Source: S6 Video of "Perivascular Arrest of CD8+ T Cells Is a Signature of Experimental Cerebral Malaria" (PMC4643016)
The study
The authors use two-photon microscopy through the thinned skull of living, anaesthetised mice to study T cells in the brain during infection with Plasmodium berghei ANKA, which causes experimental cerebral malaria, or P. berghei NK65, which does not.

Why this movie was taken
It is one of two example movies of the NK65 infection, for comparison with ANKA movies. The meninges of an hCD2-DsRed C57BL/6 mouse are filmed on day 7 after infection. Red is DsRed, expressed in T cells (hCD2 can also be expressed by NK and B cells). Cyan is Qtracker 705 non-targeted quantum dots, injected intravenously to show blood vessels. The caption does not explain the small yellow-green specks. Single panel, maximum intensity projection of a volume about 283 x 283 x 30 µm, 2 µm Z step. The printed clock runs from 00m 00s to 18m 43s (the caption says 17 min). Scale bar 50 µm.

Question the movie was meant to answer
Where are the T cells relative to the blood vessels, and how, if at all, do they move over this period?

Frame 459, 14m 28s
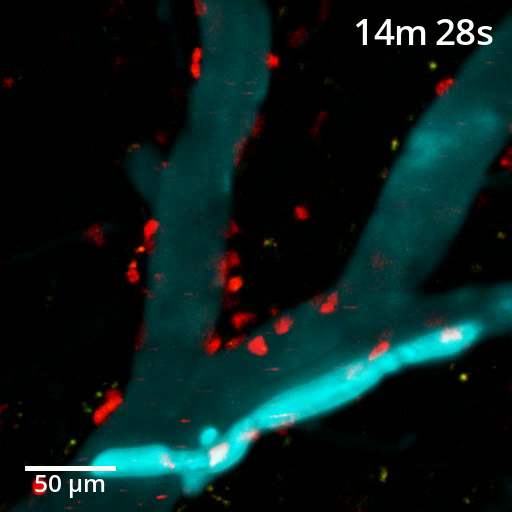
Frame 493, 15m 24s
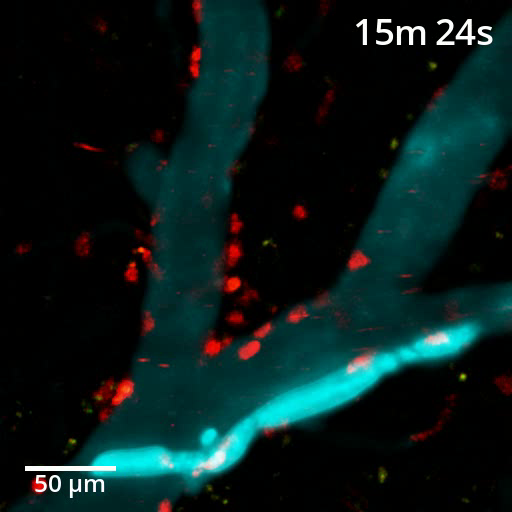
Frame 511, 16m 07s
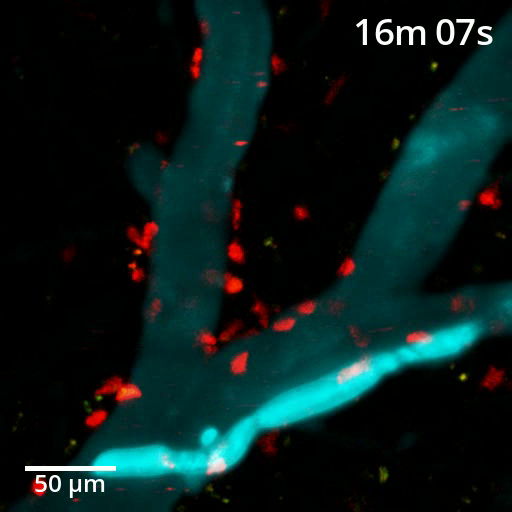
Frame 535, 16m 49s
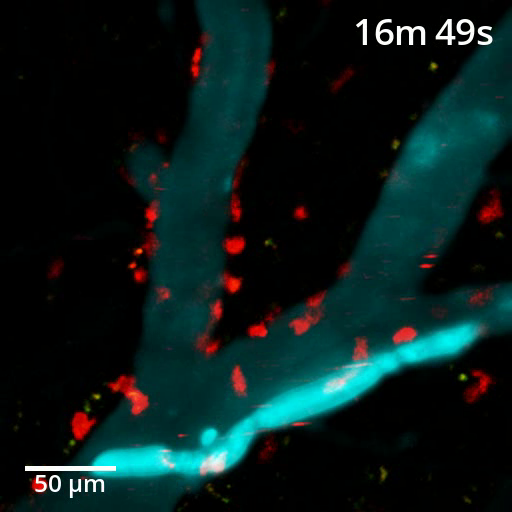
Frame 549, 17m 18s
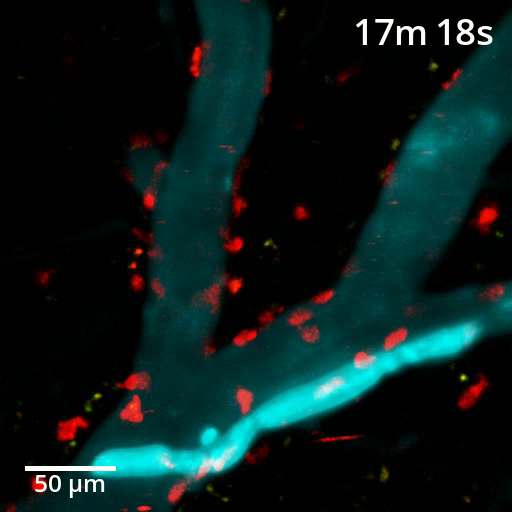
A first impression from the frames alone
A side stub empties of quantum dots within minutes while its parent vessel stays bright. Seen: the stub is bright in every panel to 13m45s, clearly dimmer by 14m28s and barely visible by about 16m07s. The narrow vessel beside it keeps its brightness and no dye halo forms in tissue. A DsRed+ T cell creeping around the nearby bend comes close to the neck at about this time. Inference: stagnant plasma was washed out by resumed flow, or the stub closed or was plugged and emptied. A T cell dislodging or blocking the neck is a guess from timing alone. Reversible plugging or reopening of a tiny meningeal side branch in a non-cerebral-malaria infection would be worth knowing about.

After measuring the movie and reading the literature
A dye-filled vessel stub empties in minutes
In one malaria-infected mouse, one small dye-filled stub beside a vessel over the brain stayed bright for 13.5 minutes and then lost nearly all its signal within about five minutes while the vessel beside it stayed bright; this flattened movie cannot show whether the stub closed, was flushed out or tilted out of view.

The cause is untested: the movie is a flattened projection, and stub depth, flow through the neck and wall position cannot be measured from it. What follows rests on one event in one mouse, with no repeat in five other movies (0 of 2 other NK65 movies).

A narrow, bright, quantum-dot-filled tube crosses a dimmer vein. Below its bend sits a rounded stub about 16 um wide. The first reader said it empties while the tube stays bright. That is seen. The stub held 207-215 display units for 13.5 minutes, began to fall between two stacks 14 s apart, and decayed with a time constant of about 1.5 minutes to 15 units. Its width shrank from 29 to 24 pixels in the first step, and the crotch between stub and bend brightened in the same step. The strongly falling tiles all lay in the stub; registration was flat. This rules out bleaching, global drift and a global focus change.

Not everything fits a simple closure. The neck kept about two thirds of its signal and the light graded smoothly from tube to tip. The bend's outer edge rose at onset. Elsewhere a bright spot in the right vein dropped near 4 minutes, a blob beside the bend brightened, and the tube's left end dimmed slowly. The stub had been growing beforehand. Most of the tube is near the display ceiling, so its constancy is only partly tested; the striated segment, below it, rose slightly.

The T-cell guess is not supported for the crawling cell. Its edge was about 12 um from the neck before onset, first touched the neck reference point at 15.4 minutes and overlapped the stub from about 17 minutes. Cells had earlier overlapped up to 38% of the stub without dimming. A faint red object near the tip before onset was not tracked.

I rank local narrowing or partial collapse first (about 40%), a local tilt out of the 30 um stack next (30%), and exchange with flowing blood third (25%). Raw planes and line scans would decide.

Fig 4, which shows this experiment, and the passages I read do not report it. Occluded microvessels beside perfused ones are already described in mouse malaria (PMC3486917), and venule narrowing in PMC4256476. What remains is the filmed time course of one stub: real in the pixels, uncertain in cause, modest in interest.

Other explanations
1) Local tilt or movement of the stub out of the 30 um stack, about 30%. FOR: outline changes shape at onset, smooth parent-to-tip gradient, slow growth beforehand, tube left end and other bright features drift in brightness. AGAINST: blob, veins and most of the tube show no step and registration is flat. Cannot be excluded without raw planes.
2) Concentrated dye flushed out or exchanged with flowing blood through an outlet, about 25%. FOR: no halo, graded signal suggests an open neck, tube about five times brighter than the large veins, a red streak crosses the neck at the onset time point. AGAINST: normal flow would clear it in seconds; tip ends below vein level. Streaks in the stub box are not rare (12 detections), so one streak is weak evidence.
3) T cell as trigger, under 5%. AGAINST: the crawling cell's edge was about 12 um from the neck reference point before onset and 11 um after; cells overlapped up to 38% of the stub between about 4.5 and 9 min, and 31% at the start, without dimming. NOT EXCLUDED: a faint red object near the stub tip shortly before onset was not tracked, and the red threshold misses dim cells.
4) Bleaching, global drift, global focus or display change, under 2%: controls do not step.

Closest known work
Nearest opened: PMC3486917 (opened, passages read): intravital imaging in rodent malaria; some cortical microvessels occluded, seen as focal absence of the plasma marker, beside perfused neighbours. Same: dark vessel beside a bright one. Different: those were already blocked; here loss of signal is filmed, in a meningeal stub, NK65, without proof of occlusion. PMC4256476 (opened, passages read): narrowed functional lumen of postcapillary venules in ECM, no complete occlusion seen; other strain and no emptying event. Abstracts only, not opened: PMC3688552, PMC6206133 (pial constriction in ANKA), PMC4222339 (leukocytes narrowing venules), PMC8395146 (pial microvasospasm and leukocyte plugs), PMC10495839 (transient capillary stalls), PMC4401649 (lumen collapse in zebrafish pruning). Left as new: only the filmed time course of one stub.

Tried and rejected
Global drift, bleaching or focus change: no step in controls. Held frames: the time points are continuous. T cell crawling at the bend as trigger: too far away at onset; earlier overlap harmless. An earlier wording that this cell reached the stub only after 17 min was too strong: its red mask touches the neck reference point at 15.4 min, still after onset; red overlaps the stub box again from 17.1 min. Red streaks as a flow test: same density over tube and veins (68 per 10,000 px), but the tube overlies a vein, so uninformative. Dye transfer into the parent: striated segment rises 4-5%, but saturation prevents a balance. S7 as replicate: rise from about 35 to 170 near frames 333-363, field drifts 9.6 px in total. S8 as replicate: tiny spot, one-step loss.

